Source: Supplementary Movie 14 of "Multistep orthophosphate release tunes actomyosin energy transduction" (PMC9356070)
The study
The authors ask how release of phosphate from myosin relates to the power-stroke, the swing of myosin's lever arm. They combine modelling, single-molecule fluorescence and high-speed atomic force microscopy (hs-AFM) of purified rabbit skeletal muscle proteins.

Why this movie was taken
It belongs to a check on imaging conditions. Heavy meromyosin (HMM, a two-headed myosin fragment) is bound to actin filaments on a lipid bilayer over mica, without added ATP. The condition is most likely ADP plus metavanadate, used as an analogue of the ADP-phosphate state; the caption does not state it. There are no fluorescent markers: in hs-AFM, colour normally shows height, brighter being higher. Two panels, a and b, have separate clocks. The supplement mentions 2 and 6.7 frames per second; from the clocks, a is probably the slower scan and b the faster. Panel a reads 0.5 s at first and 3.5 s at last; b reads 3.65 s and 7.40 s. White scale bars are unlabelled; their length is not given here.

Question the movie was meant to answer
How do actin-bound myosin heads and their lever arms look over time at each scan speed?

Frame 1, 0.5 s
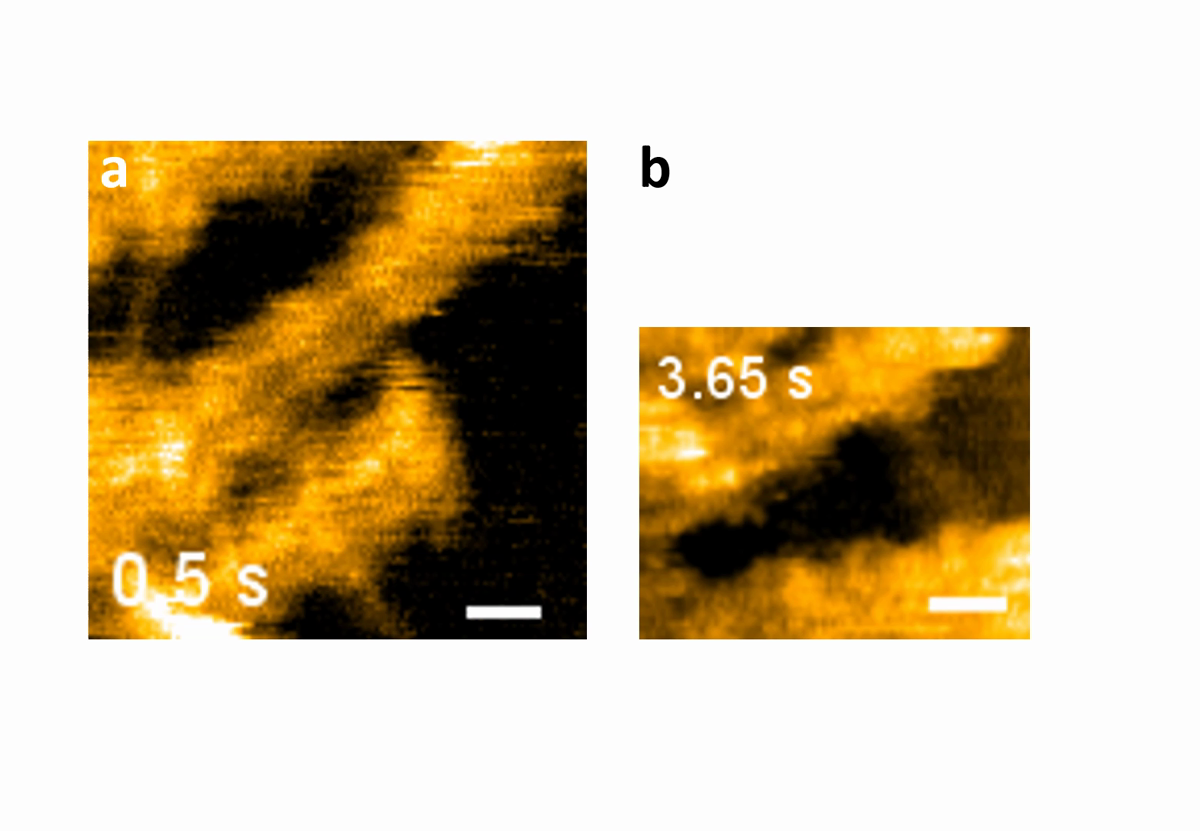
Two purified muscle proteins are held here on a lipid bilayer: actin filaments, and heavy meromyosin (HMM), whose two heads each carry a lever arm and join at a short tail. In working muscle, ATP detaches a head from actin and its hydrolysis primes the lever. The head then rebinds, and the lever swings as phosphate and later ADP leave. The order of swing and phosphate release is what the study disputes. With no added ATP, sustained cycling is not expected. If ADP and vanadate are present, they probably hold some heads in a state resembling ADP-phosphate, so the question is how stably bound heads and levers sit at each scan speed.

At this moment actin and its attached protein form tall, thick ridges above the low bilayer. In a, a long oblique ridge, probably actin carrying HMM, runs beside a shorter, blunt-ended one, with material of intermediate height partly filling the gap between them. The highest patches may be HMM heads or overlapping proteins, but no single head or lever can be assigned. Horizontal streaks where the blunt end nears the long ridge suggest loosely held protein shifting between scan lines, though unstable tip contact could also cause them. In b, two protein-rich ridges flank a gap of low membrane.

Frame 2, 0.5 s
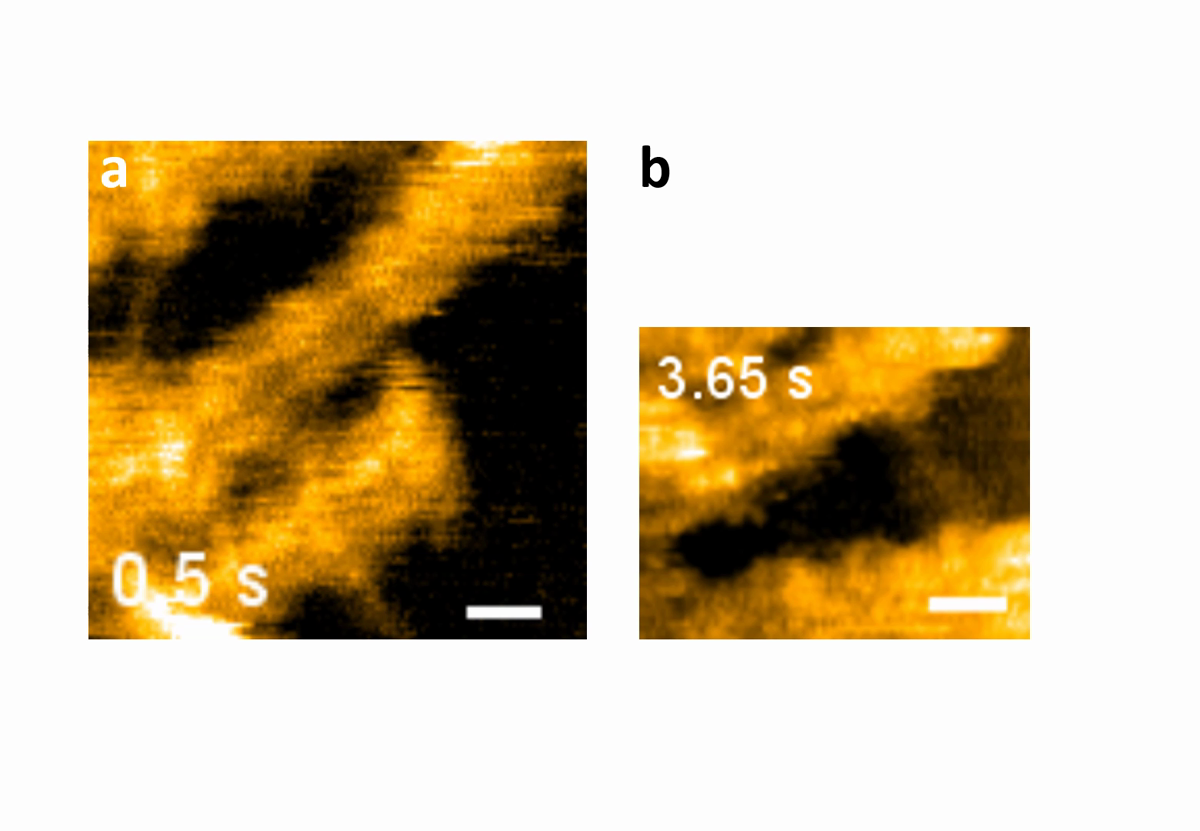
The actin and HMM show no change, because no new moment has been sampled: both clocks still read 0.5 s and 3.65 s, and even the scan-line streaks at the blunt end of the shorter ridge are the same. This is one scan of each panel held on display, so the unchanged ridges cannot be taken as evidence that the heads stay bound or that their levers stay still. That test needs a later scan in which protein along the actin either keeps its place or shifts.

One refinement to the earlier note: in b the space between the two protein-rich ridges is not uniformly low. At one end it rises to an intermediate height, perhaps from mobile or loosely held protein blurred by the scan, or from a difference in the underlying bilayer; a single scan cannot separate these.

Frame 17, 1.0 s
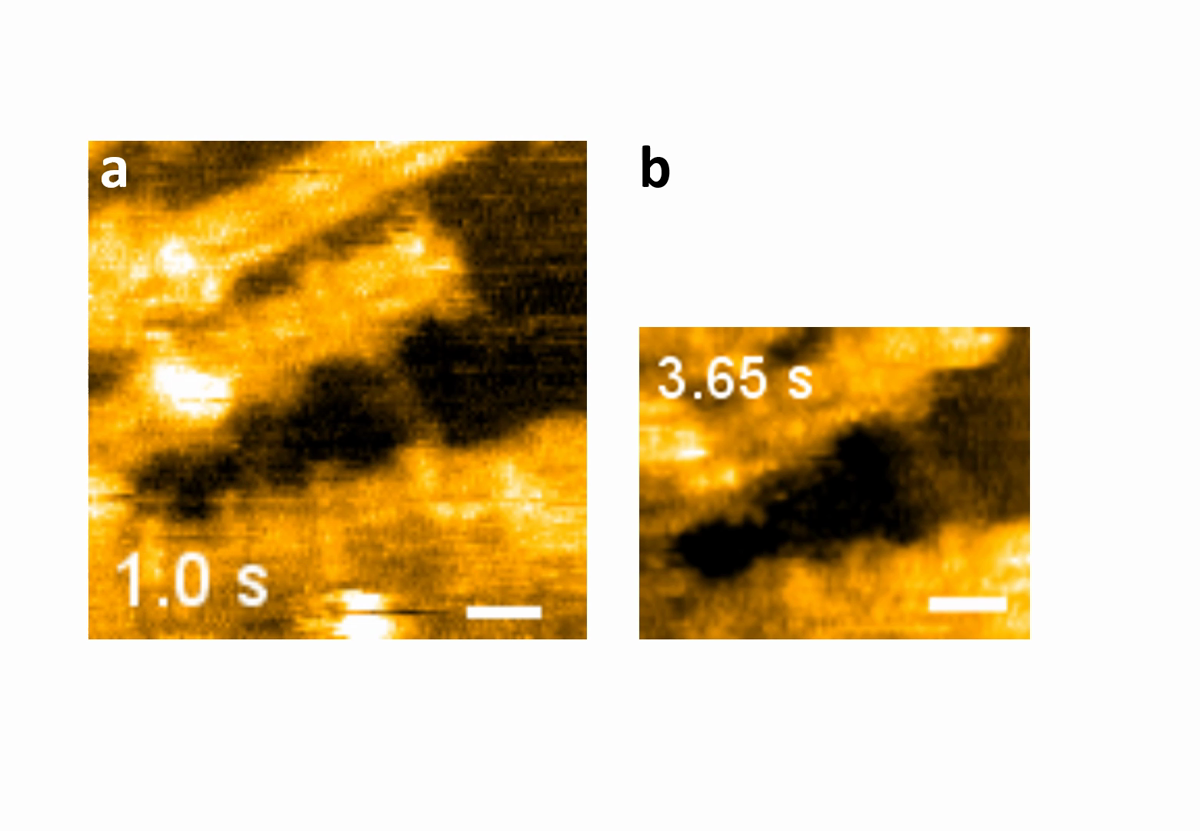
The actin and its bound protein seem to stay together as one assembly over this half second. In a, the long ridge, its blunt-ended neighbour and the slot between them all shift the same way, and a third protein-rich ridge enters view. Because they shift together, with somewhat compressed spacing, scan-field drift explains this better than myosin sliding the filaments.

Allowing for that shift, the blunt end keeps roughly its place beside the long ridge. Two tall patches, one near the slot and one farther along, also seem to keep their places. This fits stably bound HMM, but heads exchanging or levers moving between scans would be missed, and no single lever is resolved. A faint intermediate-height strand now spans the low gap to the third ridge. It may be loosely attached protein or uneven bilayer.

Panel b still holds its 3.65 s scan. Its ridge-gap-ridge layout now resembles a, and its clock starts 0.15 s after a's last time, so b is probably a faster continuation on the same filaments.

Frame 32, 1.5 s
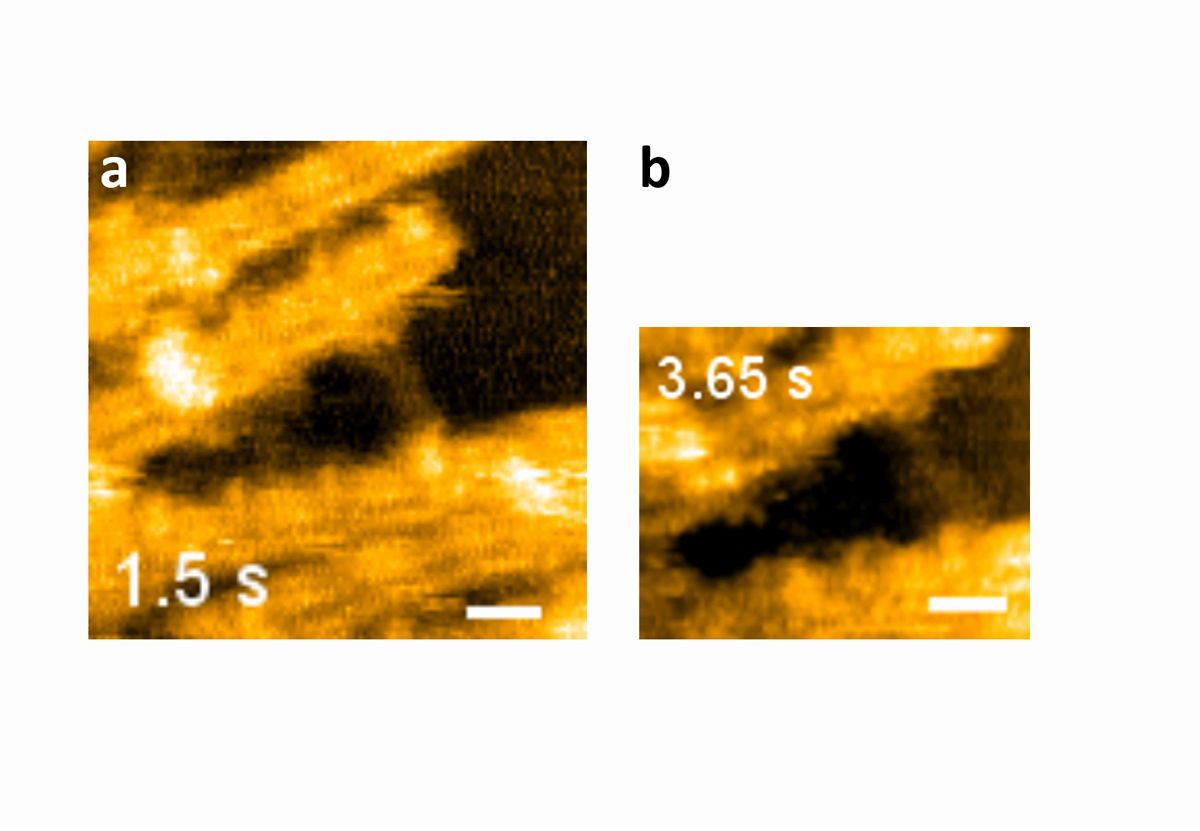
The actin filaments and most of the attached protein stay in place for another half second, while part of the bound material seems less secure. After a small common drift, the slot, the blunt end and the tall patch at the near end of the gap all reappear, as expected if HMM stays bound. That patch has changed outline, which could mean its heads or levers are shifting, but no individual lever is resolved.

The very tall, streaked deposit on the third ridge is gone, although the drift should have kept it in view. It probably detached or was moved by the tip; this is not evidence of a power-stroke. With it gone, the ridge shows lengthwise grooves, suggesting several filaments side by side.

The faint strand across the gap persists, so a momentary tip artefact is less likely. It may be protein bridging the ridges, or raised bilayer. Panel b still holds its 3.65 s scan.

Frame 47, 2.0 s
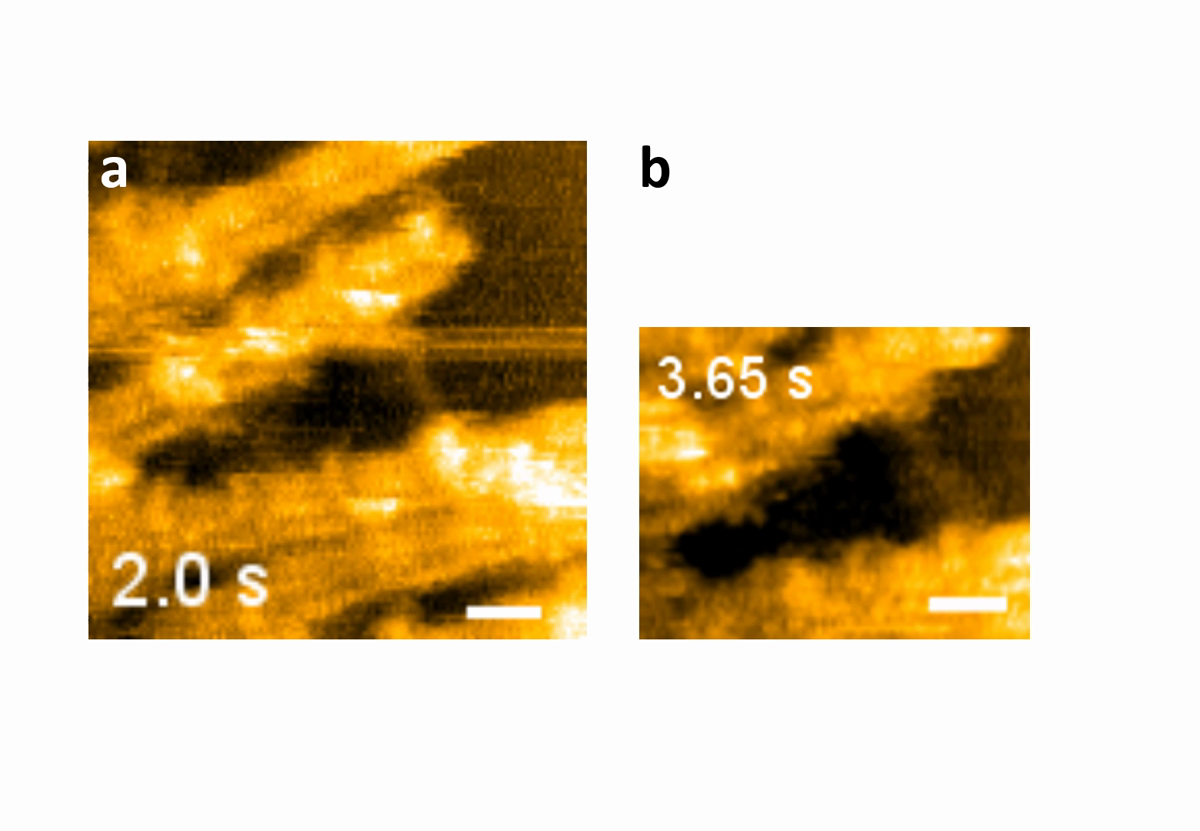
The actin scaffold holds while the protein on top of it rearranges. The slot, the blunt end and the main gap all return after little drift, so the filaments are not visibly sliding. Along the blunt-ended ridge, however, new short, tall patches appear, while the patch at the near end of the gap becomes smaller and less tall. On the third ridge, the tall area broadens towards the foot of the faint strand. HMM heads or levers probably shift, or loosely held molecules move and rebind, but no single lever can be followed and no swing is shown.

Some of the change may not be molecular: streaks cross the whole scan, bare bilayer included, showing a brief tip disturbance, and patches near them are suspect. Because tall material on the third ridge varies between scans, the earlier loss there may have been redistribution rather than detachment. The strand persists, still favouring a real bridge or raised bilayer. Panel b has not advanced.

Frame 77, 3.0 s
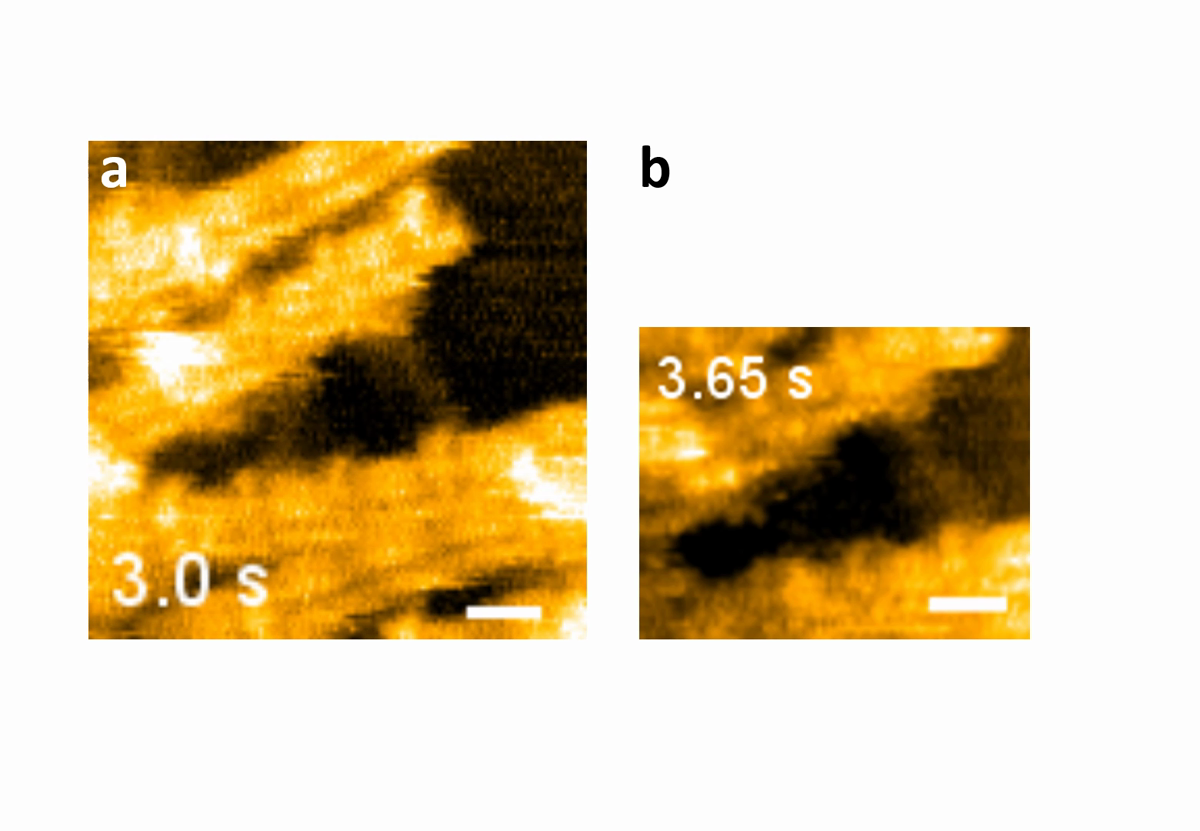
The actin filaments keep their arrangement for another second, while the protein bound to them keeps changing height at particular sites. The slot, blunt end and main gap barely move, so the filaments still show no sliding. The short tall patches on the blunt-ended ridge have gone by 2.5 s, and the third ridge's tall area has withdrawn from the strand's foot. One of the short patches lay on the streaked scan lines and was probably tip disturbance; the other lay clear of them and may have been loosely held HMM shifting.

By contrast, the site beside the near end of the gap, where tall material recurs, is now broader and taller. HMM may be gathering or reorienting there, but its abrupt upper edge along a scan line suggests protein moved, or the tip faltered, mid-scan. No lever swing can be read from this.

The faint strand persists and stands above the low surface on both sides, which favours bridging protein over a simple bilayer step. Lengthwise grooves on the long ridge suggest adjacent filaments. Panel b has not advanced.

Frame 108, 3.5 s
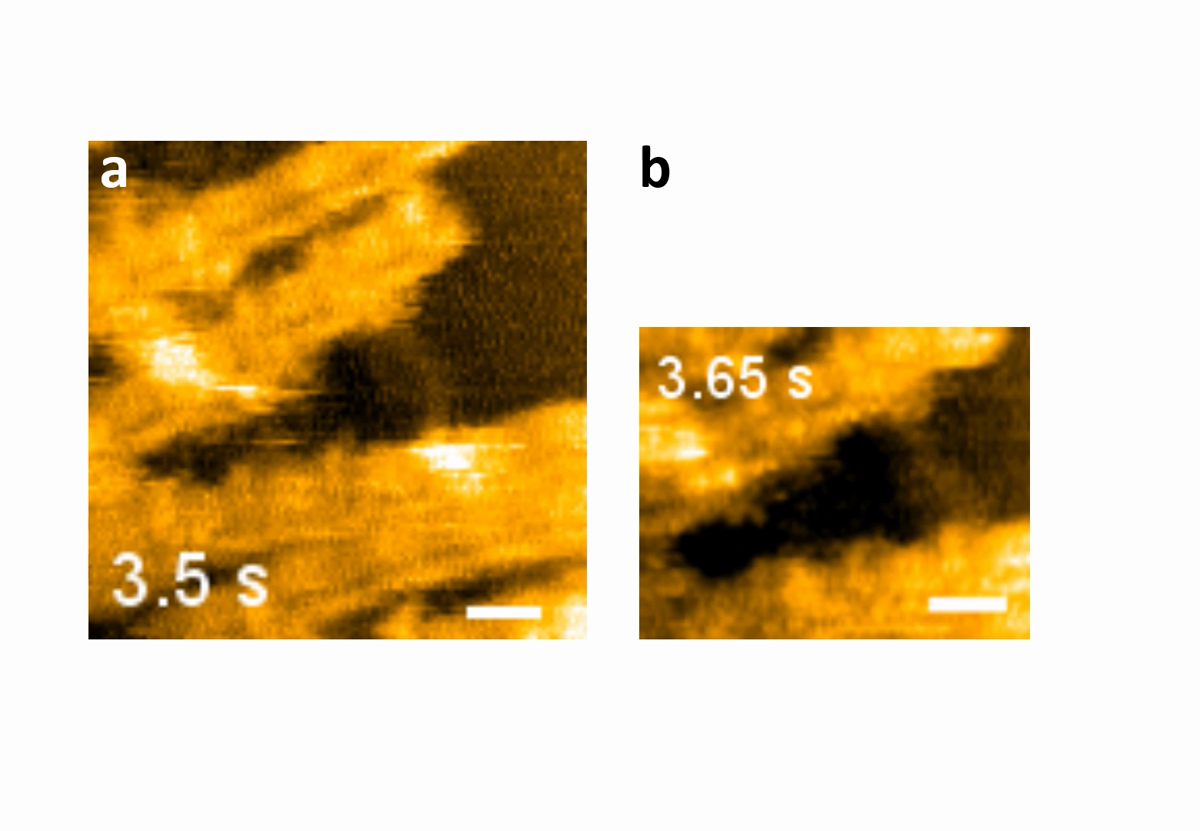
The actin filaments end panel a's series still in place, while the tallest attached protein remains unsettled. The slot, the blunt end and the main gap return with little shift, so nothing suggests myosin is sliding the filaments. The recurrent tall site beside the near end of the gap persists but is smaller. On the third ridge, the tall patch farther along is gone and one now stands by the strand's foot, nearly one and a half scale bars away, where tall material also stood at 2.0 s. That suggests loosely held HMM moving or exchanging between sites rather than a lever swinging in place, though the patch's streaked, abrupt edge also allows a tip effect.

The strand is still there. It stands well above the gap floor and somewhat above the bilayer just outside, so a local bridge of protein, perhaps HMM joining the two ridges, remains the better reading. The outer bilayer now also lies above the gap floor, so a bilayer step may run along the same line. Overall contrast has softened, so the general drop in ridge brightness is not evidence of HMM loss. Panel b has not advanced, leaving the faster test to come.

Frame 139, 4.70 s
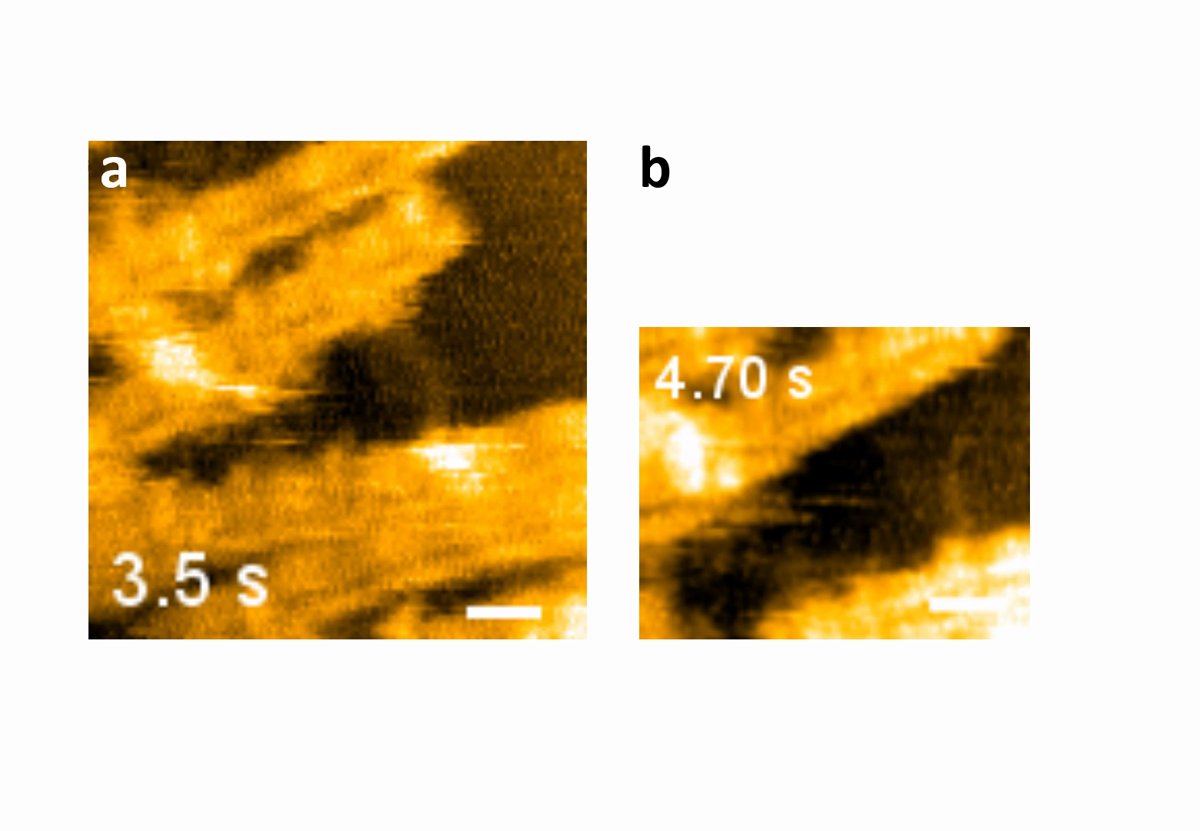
The actin ridges keep their course at first in panel b's faster scans, the same filaments picked up from a, while protein at their edges comes away. The gap-facing flank of the blunt-ended ridge starts ragged, loses its projecting material by about 4.1 s, and is then straight. The strand loses its join to that flank at the same time, while its foot on the third ridge stays raised above both sides. Loosely held HMM that linked the two ridges may have let go of one of them, or the tip may have swept it off; either way, some of the earlier stepped outline was probably attached protein rather than filament ends.

At the narrow end of the gap, protein of intermediate height flickers and streaks, as expected of mobile molecules. Then, between 4.55 and 4.70 s, the third ridge's gap-facing edge retreats by about a fifth of a scale bar along its middle and drops away completely at the narrow end, while the blunt-ended flank hardly moves. A filament or bundle pivoting sideways could explain this, as could protein released or swept away. The tall site opposite stands out more strongly, partly through a contrast change. Later scans must show whether the retreat lasts. No lever arm is resolved, and nothing slides along its length.

